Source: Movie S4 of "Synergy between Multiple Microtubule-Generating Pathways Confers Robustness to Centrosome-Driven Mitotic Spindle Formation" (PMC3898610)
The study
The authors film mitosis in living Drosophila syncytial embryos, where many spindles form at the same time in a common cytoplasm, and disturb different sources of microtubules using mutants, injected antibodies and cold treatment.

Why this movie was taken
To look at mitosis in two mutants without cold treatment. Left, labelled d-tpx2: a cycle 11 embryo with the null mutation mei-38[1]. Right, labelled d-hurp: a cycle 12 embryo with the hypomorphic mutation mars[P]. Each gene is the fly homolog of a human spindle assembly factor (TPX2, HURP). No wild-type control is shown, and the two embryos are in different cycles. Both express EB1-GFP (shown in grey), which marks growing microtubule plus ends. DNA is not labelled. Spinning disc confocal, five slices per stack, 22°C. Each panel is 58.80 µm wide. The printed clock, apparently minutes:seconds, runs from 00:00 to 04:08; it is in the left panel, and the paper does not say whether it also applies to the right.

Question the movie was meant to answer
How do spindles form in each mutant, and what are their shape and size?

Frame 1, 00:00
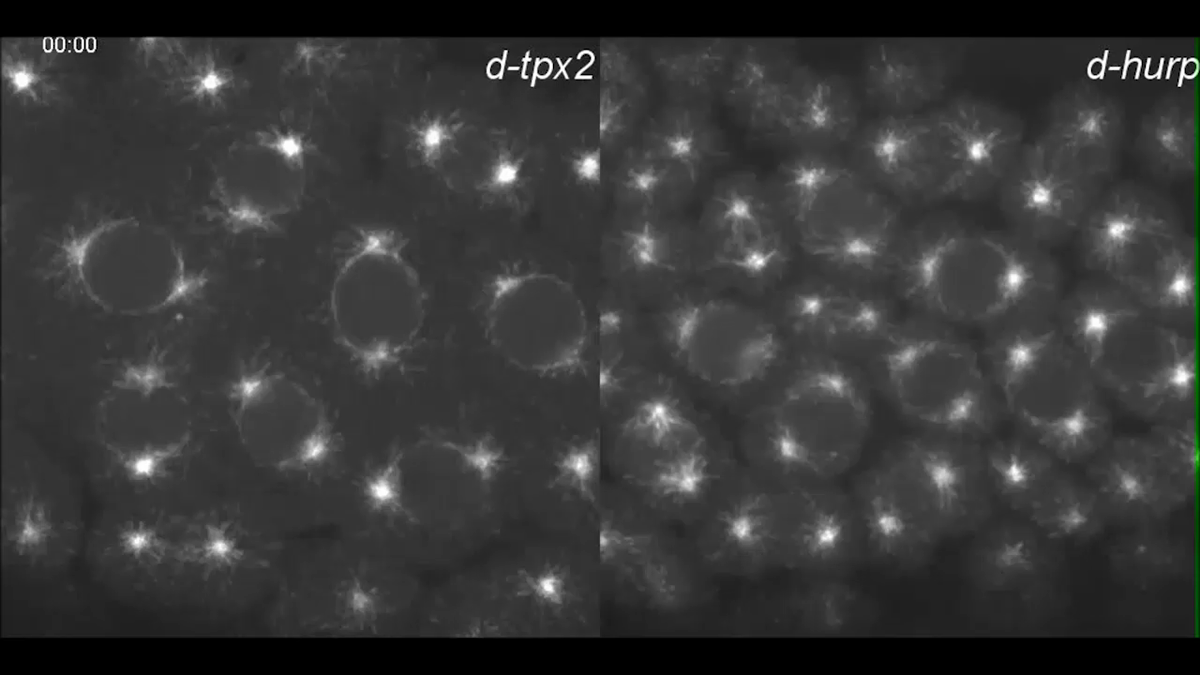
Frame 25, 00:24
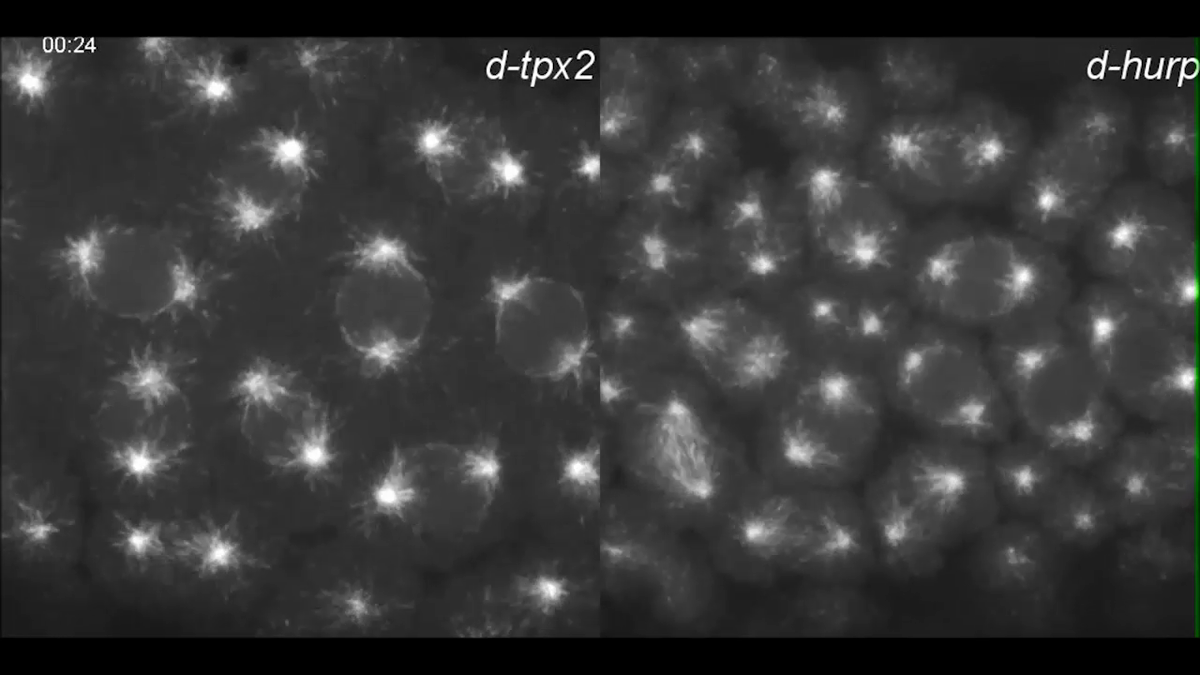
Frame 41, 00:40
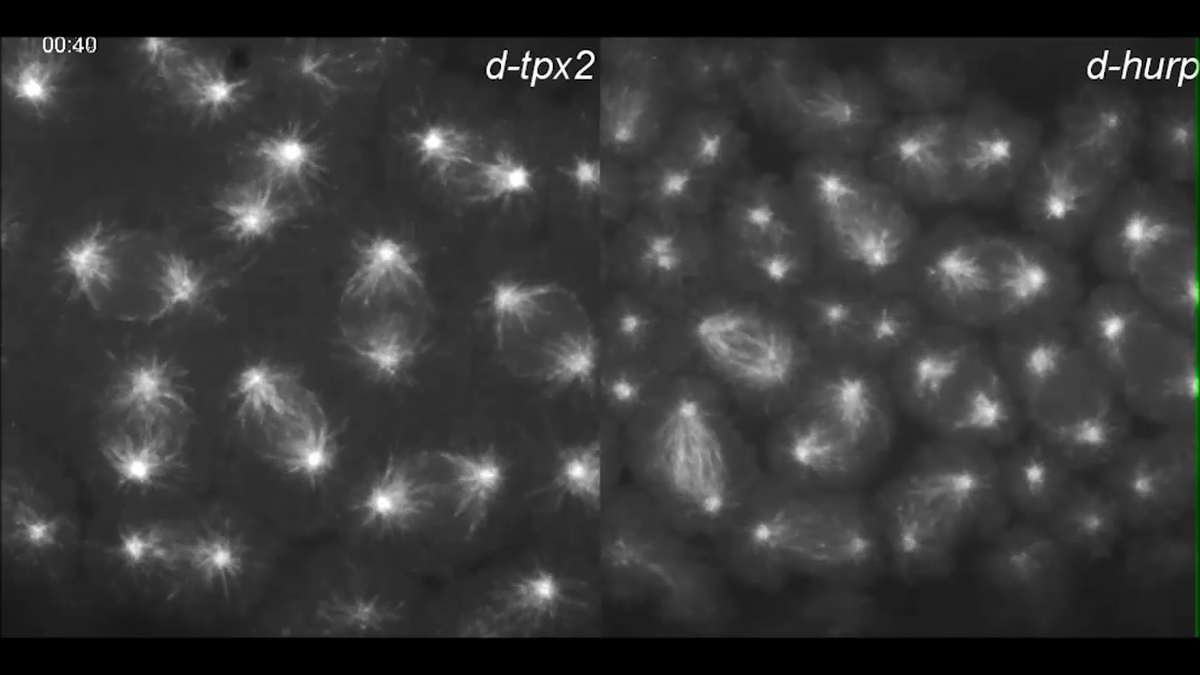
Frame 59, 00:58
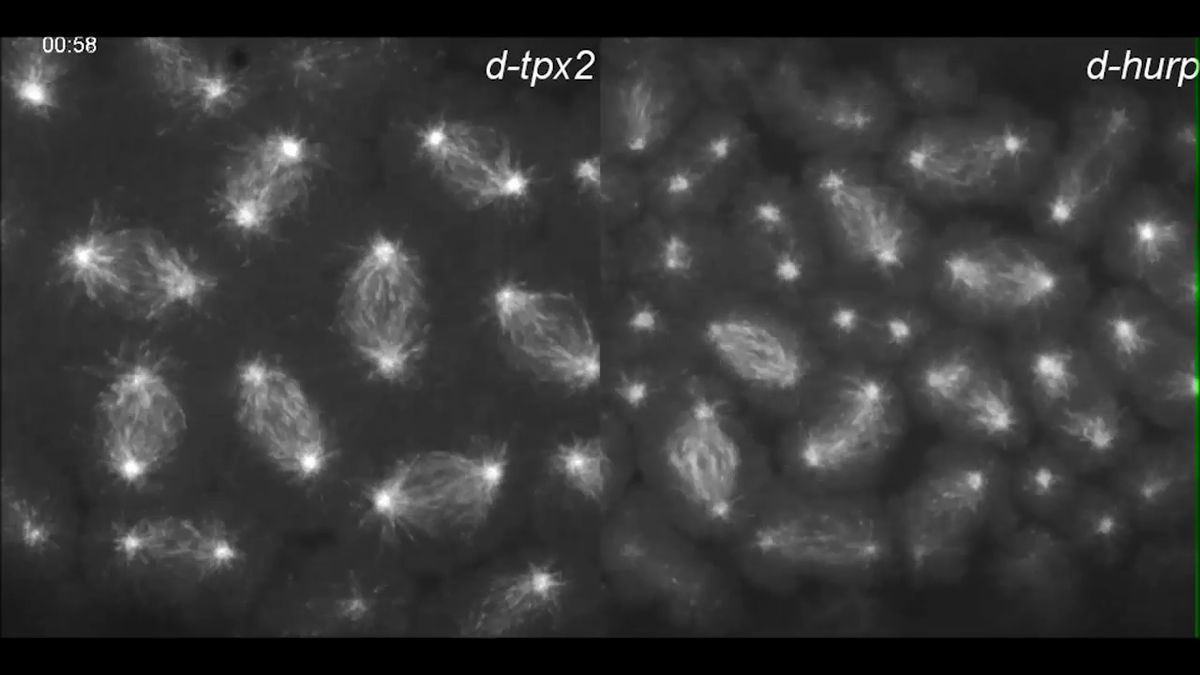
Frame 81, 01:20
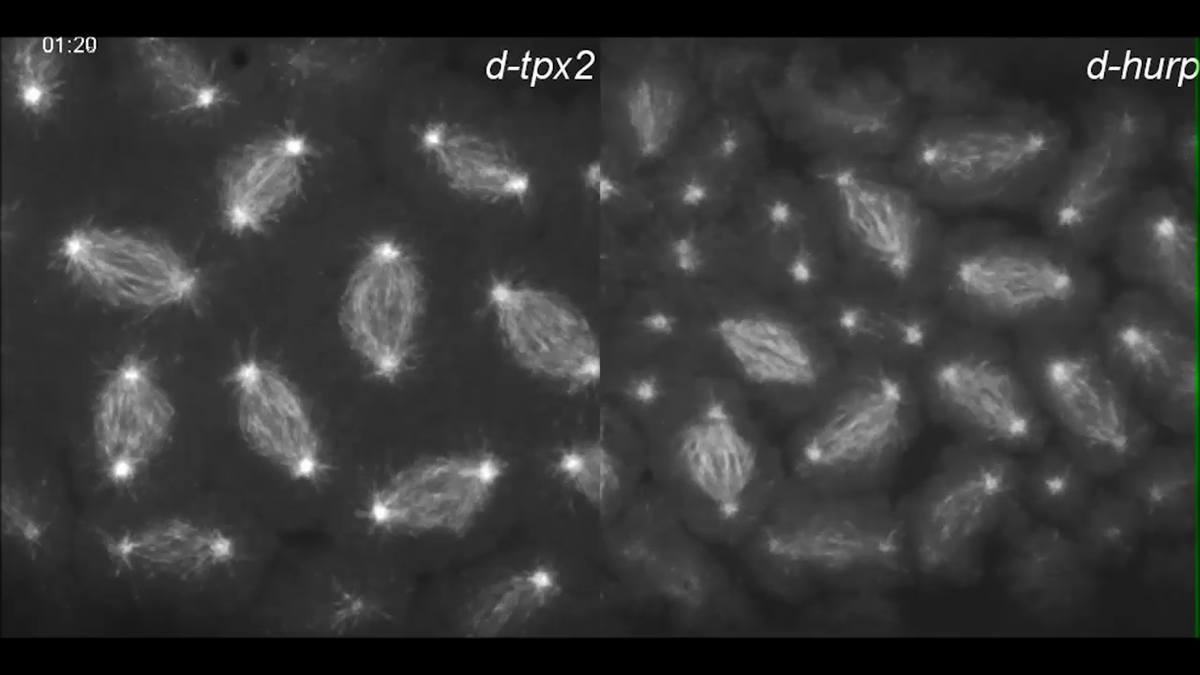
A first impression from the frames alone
Centrosomes of one spindle stay unequal: the looser one early is the one that loosens most late. Seen: in the lower-left nucleus the lower centrosome is compact and the upper one diffuse at frame 1. In the upper and lower-middle nuclei one centrosome is also brighter. After about 02:54 the initially weaker pole opens into a ragged tuft while its partner stays compact to frame 249. Inference: either a lasting difference between mother and daughter centrosomes in pericentriolar material, or a stable tilt that places one pole deeper. Syncytial divisions are usually treated as symmetric, so persistent inequality would be of interest.

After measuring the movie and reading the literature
Unequal spindle poles, cause unresolved, perhaps focus
In one mutant fly embryo, all seven spindles whose two ends differed at the start had the same dimmer end at the finish, but in three of them the difference vanished or reversed in between, it did not repeat in the one normal embryo or the second-mutant embryo measured, and without depth information it may only reflect how the spindles lie in the imaged slices.

What cannot be tested comes first: the movie has no depth, centriole-age or PCM information, so the cause of unequal poles is open. "Artefact" is my leading guess, not a demonstration.

Seen: I tracked both poles of nine d-tpx2 spindles. Seven were unequal in brightness early, and in all seven the early dim pole was also the dim pole in the last 20 s. In E (lower-left) frame 1 is 107 vs 204; in A (upper) 203 vs 122; F (lower-middle) starts equal and diverges later. The early-end correlation is r=0.84 (p=0.02) for seven well-framed pairs but 0.55 (p=0.13) for all nine. A ring outside the saturated core gives 0.87 and 0.64.

Not as claimed: "stay unequal" holds for 4 of 7, one only nominally. A, E and G lose or reverse the difference around frames 101-150, in core and ring; early asymmetry predicts nothing there. Looseness proper (concentration, spread) is not significantly correlated from early to end.

Repeat: four usable wild-type spindles show no persistence (one reverses), nor do eight d-hurp spindles. These are single embryos in different cycles, so they neither establish nor exclude a d-tpx2 effect.

Cause: depth or tilt (about 40%) is suggested by H, equal at both ends of the movie but 78 vs 150 between, by I, which loses a pole after an equal start, and by wild-type edge spindles losing poles. My tests of it came out negative or inconclusive: a dome model is at chance (4 of 9), the separation proxy has p=0.17, and fibre contrast is uninformative once one outlier is removed. Return to the same side in 7 of 7 requires a partly stable tilt. A lasting centrosome difference (about 25%) fits that return but not the gap; the known old/new-mother difference is essentially gone by the end of S phase in normal embryos (PMC9156973). Chance with post hoc windows is about 20%, d-tpx2 pole disorder about 12%.

General late dimming is ordinary: centrosomal microtubules fall on entering mitosis (PMC10898259). The source paper does not discuss within-spindle inequality in cycling embryos; Figure 3A stops at 90 s and Figure 3D averages spindles, though one wild-type kymograph in Figure S1A is lopsided.

Verdict: an intermittent brightness inequality in seven spindles of one embryo, unreplicated. Full-depth stacks with PCM and age markers in several d-tpx2 and wild-type embryos would decide.

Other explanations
1. Lasting centrosome difference (mother/daughter, PCM amount), about 25%. For: 7 of 7 early-unequal pairs agree at the end; holds outside the clipped core (r=0.87, n=7); E spread is higher on the same side throughout. Against: 3 of 7 lose or reverse it mid-movie; absent in 4 wild-type and 8 d-hurp spindles; in normal embryos the old/new-mother Polo difference is essentially gone by the end of S phase (PMC9156973). Untested: no age or PCM marker.
2. Chance and selection, about 20%. One embryo, post hoc windows, n=9 Pearson p=0.13, two of three shape/brightness measures not significant; F, one of the three named spindles, is equal at frame 1.
3. d-tpx2-specific pole disorder, about 12%. For: barrel spindles; GFP-D-TPX2 weakly at centrosomes (Fig 2C); not seen in the two comparison embryos. Against: one embryo per genotype, different cycles, mid-movie loss.
4. Display clipping or bleaching alone, about 3%: excluded as sole cause by the ring measure.

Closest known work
Nearest opened: PMC9156973, Drosophila syncytial embryos: new-mother centrosomes start S phase with less Polo than old-mother ones (citing Conduit et al. 2010), essentially equal by the end of S phase. Same: unequal sister centrosomes, same tissue. Differs: S phase, Polo, wild type, not lasting into mitosis. What would be left as new: inequality of EB1 signal returning on the same side before anaphase in d-tpx2, seen in 7 of 7 early-unequal spindles of one embryo, cause untested.
PMC10898259 (opened): PCM and centrosomal microtubules fall on entry to mitosis, so general late polar dimming is expected; passages read do not follow sister inequality.
PMC3227607 (opened): D-TPX2/Mei-38, mild phenotype; no sister inequality in passages read.
PMC7433902, PMC10074082 (abstracts only): centrosome asymmetry in neuroblasts. PMC4542290 (abstract only): PCM dispersal without PLP.

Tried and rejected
Dome/position model: no predictive value (4 of 9). Brightness vs separation as depth proxy: p=0.17. Fibre contrast: an apparent late r=-0.79 came from spindle I; without it r=-0.07, so it says nothing for or against defocus. Outer-half flux: early-end r=0.03 in 7 pairs. Clipping as the cause of the mid-movie loss: not supported by the ring measure, though ring pixels beside a very bright core can also be near ceiling. Wild-type all-pair r of about 0.9: rejected because spindle 6 leaves the frame; d-hurp late tracks are dim. Two blank panels in a check (E, frames 225, 249) were a cropping slip.

